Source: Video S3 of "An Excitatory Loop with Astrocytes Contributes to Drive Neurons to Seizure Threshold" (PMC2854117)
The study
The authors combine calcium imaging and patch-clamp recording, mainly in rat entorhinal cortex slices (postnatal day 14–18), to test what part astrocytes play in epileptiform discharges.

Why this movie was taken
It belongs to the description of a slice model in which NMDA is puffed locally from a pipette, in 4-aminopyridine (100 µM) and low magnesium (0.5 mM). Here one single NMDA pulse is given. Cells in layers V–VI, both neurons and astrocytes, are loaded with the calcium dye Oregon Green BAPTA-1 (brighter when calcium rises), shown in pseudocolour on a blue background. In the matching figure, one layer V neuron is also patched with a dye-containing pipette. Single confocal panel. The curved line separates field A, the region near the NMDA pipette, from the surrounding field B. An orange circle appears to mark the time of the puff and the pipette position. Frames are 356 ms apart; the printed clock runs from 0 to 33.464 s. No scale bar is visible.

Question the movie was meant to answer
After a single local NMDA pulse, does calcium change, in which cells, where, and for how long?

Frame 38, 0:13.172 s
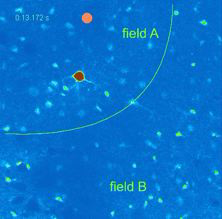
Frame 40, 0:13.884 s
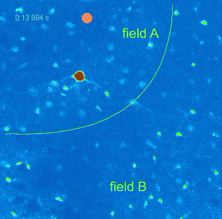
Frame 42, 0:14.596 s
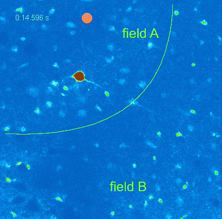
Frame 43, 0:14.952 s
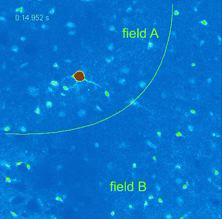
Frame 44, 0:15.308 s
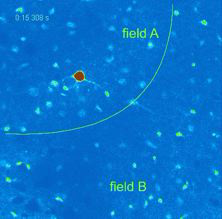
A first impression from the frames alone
Some field A neurons seem to follow the network volleys rather than the drug. The rounder soma below the patched neuron brightens in the first puff frame, falls almost to baseline at 13.9 s and rises again at 14.6 s. Field B neuropil does the same: faint at 13.2 s, lower at 13.9 s, and up again at 14.6-15.0 s. The large pale soma beside the patched neuron also brightens at 15.7 s, with the next neuropil event. Other field A cells climb steadily meanwhile. The puffed area may therefore hold two classes: cells held depolarized by NMDA and cells driven mainly through synapses in bursts. The second class may be the link that carries activity outward. The link between the cells and the neuropil rests on only a few events.

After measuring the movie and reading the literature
One puffed neuron flickers with bursts, others climb
After one local NMDA puff, one nearby neuron brightens, fades and brightens again while most neighbours climb or hold; over time most of these cells come to follow network bursts, so a separate class of burst-driven cells is not shown.

What could not be tested comes first. Separating drug drive from synaptic drive needs TTX or AMPA block, and neither was used in any movie. In this movie alone, with three volleys, no cell's correlation with the neuropil survives correction for 20 cells (0 of 20). And one test went against an attractive idea: the round soma led 0 of 14 testable volleys in Video S4.

What is seen is real. The round soma jumps in frame 38, drops to a fifth of that by frame 40, and rises higher in frames 43 and 46, with no drift and after subtraction of its surroundings. Field B neuropil peaks in frames 38, 42-43 and 45. Six of 20 cells dip after frame 38; three of the six dip again in S4, the same field, including the round soma.

Do these cells follow the network? Line-scan timing shows that the soma's second rise began about 95 ms or more before the second volley. I first read this as a possible lead. As neighbours climb in the same frames, and the lead is absent in 14 later volleys, a direct NMDA climb is the simpler account. Those 14 all belong to the ictal phase, so the early phase remains nearly untested.

Are there two classes? In S4, following is stronger late than early in 15 of 20 cells, significantly in 4, and 19 of 20 follow the late ictal bursts. So for at least four cells, following is a state and not a fixed identity. The round soma, however, follows from the start, and a small stable subset is not excluded. The NMDA ramp and dye saturation may also hide early volleys. Decay speed alone does not explain the soma, since two neighbours decay as fast yet climb. Distance from the pipette relates to following in S4 but not S3.

The paper's TTX panel, two traces after a double pulse, shows a surviving direct response without volleys (Fig. 4E), which fits a mix of direct drive and network drive; that mix is inferred here. Fig. 4D1 already plots a spiky and a smooth neuron for the single pulse. Later work describes time-locked barrages around such foci.

The observation is confirmed. Mixed drive is the best explanation; two classes, and a cell that links the focus to its surround, are not established. Fast imaging over many single pulses, with AMPA block, would decide.

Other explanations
1. Two stable classes, NMDA-held and synaptically driven (about 20%). For: R dips in both movies and is a top follower in all windows. Against: 4 of 20 cells change from weak to strong following; only 3 of 6 dips repeat; TTX spares the initial field A response in the paper's panel, which shows two traces.
2. R takes part early and helps start volleys (about 5%). For: 1 event in S3. Against: R led 0 of 14 S4 volleys that reached lower rows first; these 14 all fall in the ictal phase (frames 80-211), so the early phase is hardly tested. A simple NMDA climb explains R's early rise in S3.
3. Faster calcium decay alone (about 12%). For: R falls to 0.56 of peak one frame after a burst, others to 0.82-0.94. Against: triangular and pale cells decay alike (0.51, 0.63) but climb after frame 39.
4. Artefact (under 3%): no drift, ring subtraction keeps the dip, repeats in S4.
R's cell type, and whether such cells carry activity outward, cannot be told.

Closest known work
Nearest: PMC2854117 itself (opened): Fig. 4D1 already plots a spiky and a smooth field A neuron for the single pulse. Left as new: counting the dips and showing that following increases with time in S4.
PMC4751973 (Losi et al. 2016, opened in passages): same NMDA/4-AP model; before spread, distant pyramidal cells receive inhibitory barrages correlated with parvalbumin interneuron firing. Same: local focus drives time-locked barrages outside. Differs: recordings outside the focus, no sorting of puffed cells.
PMC6462485 (2019, opened in passages): zero-magnesium slices; large neuropil signal before recruitment, a few somata active early, interneuron bursts locked to glutamatergic barrages. Same: few somata follow neuropil events. Differs: no drug focus.
PMC3591699 (Cammarota et al. 2013): not in the open collection, unread.

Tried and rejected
Drift and duplicates (none). Neuropil spill. R as a leader: 0 of 14. Decay speed alone. Pipette distance: not in S3. Rank agreement of following between S3 and early S4: rho 0.26, p=0.27, not significant. Corrected tests in S3: 0 of 20. Positive control: the same correlation finds the visible late S4 bursts in 19 of 20 ROIs. Saturation could not be tested without calibrated intensity.

